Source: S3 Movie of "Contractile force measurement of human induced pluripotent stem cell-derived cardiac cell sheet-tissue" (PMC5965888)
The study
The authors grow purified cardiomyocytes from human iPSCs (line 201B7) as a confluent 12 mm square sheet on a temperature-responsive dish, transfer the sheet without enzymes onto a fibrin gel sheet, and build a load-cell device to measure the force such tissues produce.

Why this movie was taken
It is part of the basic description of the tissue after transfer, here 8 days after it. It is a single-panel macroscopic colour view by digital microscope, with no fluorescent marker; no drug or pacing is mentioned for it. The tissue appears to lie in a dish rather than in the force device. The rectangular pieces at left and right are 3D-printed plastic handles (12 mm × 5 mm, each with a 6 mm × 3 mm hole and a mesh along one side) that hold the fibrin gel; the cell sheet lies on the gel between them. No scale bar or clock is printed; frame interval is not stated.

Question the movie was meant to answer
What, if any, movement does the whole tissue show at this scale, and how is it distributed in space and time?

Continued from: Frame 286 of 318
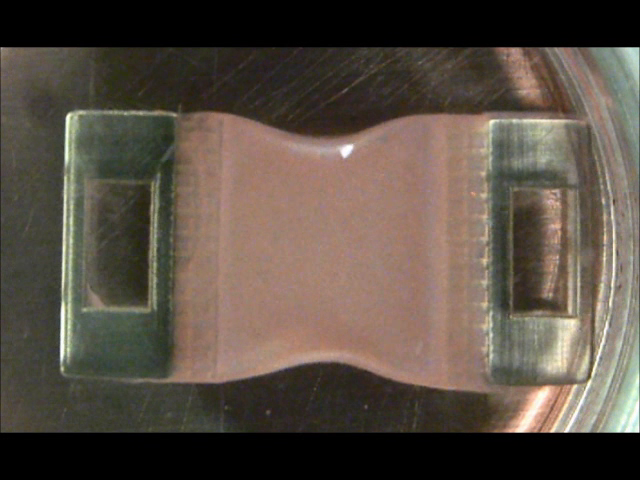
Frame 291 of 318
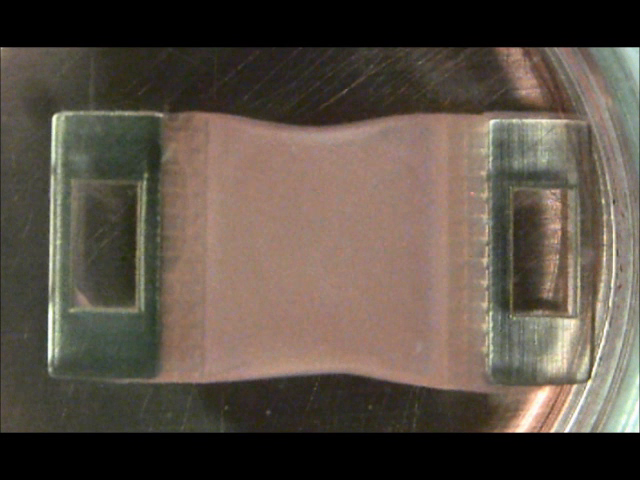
The sheet relaxes through the main part of its fifth beat: the waist widens by about 10% and the gap between the handles lengthens by about 4%, all of it through the left handle. Movement starts slowly, is fastest around frames 289–291, and has not stopped by frame 291. Calcium reuptake is probably freeing cross-bridges, so the compressed fibrin increasingly overcomes the remaining tension, as in the third beat.

Both margins now move outward by similar amounts, again confining the lower edge's lead largely to the turning points. The upper margin uncurls, its glint gone by frame 289, and the left handle turns back steadily as its upper end catches up. That order fits the upper side releasing its lengthwise pull last, though a handle freed from uneven friction could turn back in the same way.

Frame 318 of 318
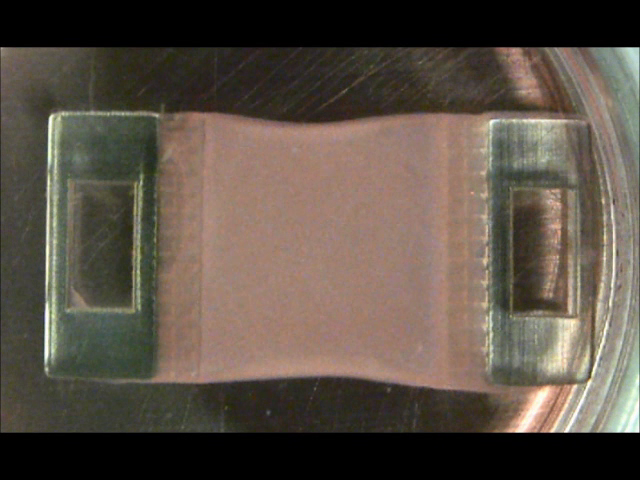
The sheet finishes its fifth relaxation and rests in diastole. The waist widens by about 3% and the left handle moves outward by about 1% of the gap, mostly by frame 295 and with little change after frame 300, while the right handle stays still. The last cross-bridges are probably detaching as calcium falls, leaving fibrin recoil to run out against drag. The left handle ends close to its between-beat angle, so the turn at frame 286 came and went with the contraction, although part of the slant seen then belongs to its resting posture.

The tissue returns to its shallow bow for the fifth time, with width and length unchanged. Its position has crept, however: the right handle lies about 0.1 mm toward the lower side of where it started and the left handle is about half a degree turned, built up in small steps with each beat while the dish stayed still. The uneven pull probably walks the construct across the dish. No extra beat appears, and a sixth would fall near frame 337, after the movie ends.

Overall, the cardiomyocytes act as one muscle, regularly shortening tissue and gel together, most freely at mid-span. Whether they pace themselves, where excitation starts and how much force they produce remain beyond this view.

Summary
This human cardiomyocyte sheet works as one muscle on a soft fibrin gel. Each beat probably begins with excitation spreading through gap junctions; calcium release then lets myosin shorten the cells, and cell junctions and matrix carry the pull to the gel and handles. As calcium is cleared, myosin detaches and the compressed fibrin probably pushes the tissue back to length. Excitation, calcium and cross-bridges are inferred, not seen here; in the same study's calcium movie, a sister tissue shows calcium rising almost together across the sheet, about 5 s apart.

The sheet rests at first, then beats five times, starting near frames 38, 97, 158, 217 and 277, about 60 frames apart. Each contraction peaks within roughly five frames (near 42, 103, 162, 221 and 282), narrowing the waist by about a sixth and drawing the handles together by about 7% every time. Most recovery follows within 10–13 frames, with a short tail, then a long diastole. The tissue returns to the same bowed shape each time, without lasting shortening or weakening.

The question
The movie answers clearly that the whole tissue moves: it makes repeated, nearly synchronous contractions strong enough to deform the gel and move the handles. Narrowing is greatest at mid-span and restrained at the meshes; the left handle does most of the travel, the right roughly a sixth as much and returns sooner. Contraction is fast, relaxation slower and rest longest. Frames 1, 95 and 318 show rest, 158 a contraction just starting and 231 late relaxation; frames 100–113 and 278–291 show contraction passing into relaxation.

It answers only partly on timing and cause. Without a frame interval, rate and velocity are unknown. Related tissues from this iPSC line beat spontaneously (PMC12371756), but neither spontaneous pacing, activation path nor force can be established here.

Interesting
1. The lower free edge leads in all five beats by about one and a half frames and turns first into relaxation. The left handle turns with it, its lower end drawn in first and its upper end released last. Excitation may reach the lower side earlier, or that margin may be softer and the handle's friction uneven. I am confident of the lead, and moderately inclined to a timing difference; repeated frames blur exact lags. High-speed voltage or calcium mapping, with pacing from opposite edges, would separate these.

2. The margins glint near peak contraction, suggesting that they curl. Cells pulling on one face of the gel could bend it, so the overhead view would misstate true shortening. I am moderately confident. Side-view imaging or optical coherence tomography during a beat would test it.

3. A shallow bow persists through every diastole. Steady myosin tension, earlier gel compaction by cells or original gel shape could cause it. I am confident of the bow, but not of its origin. Comparing cell-free gels, following shape from transfer, and adding blebbistatin would help: rapid widening would indicate active tension, persistence a remodelled or preformed shape. Shape is recovered while position is not: the right handle steps about 0.02 mm sideways with each beat, so the construct slowly walks on the dish.

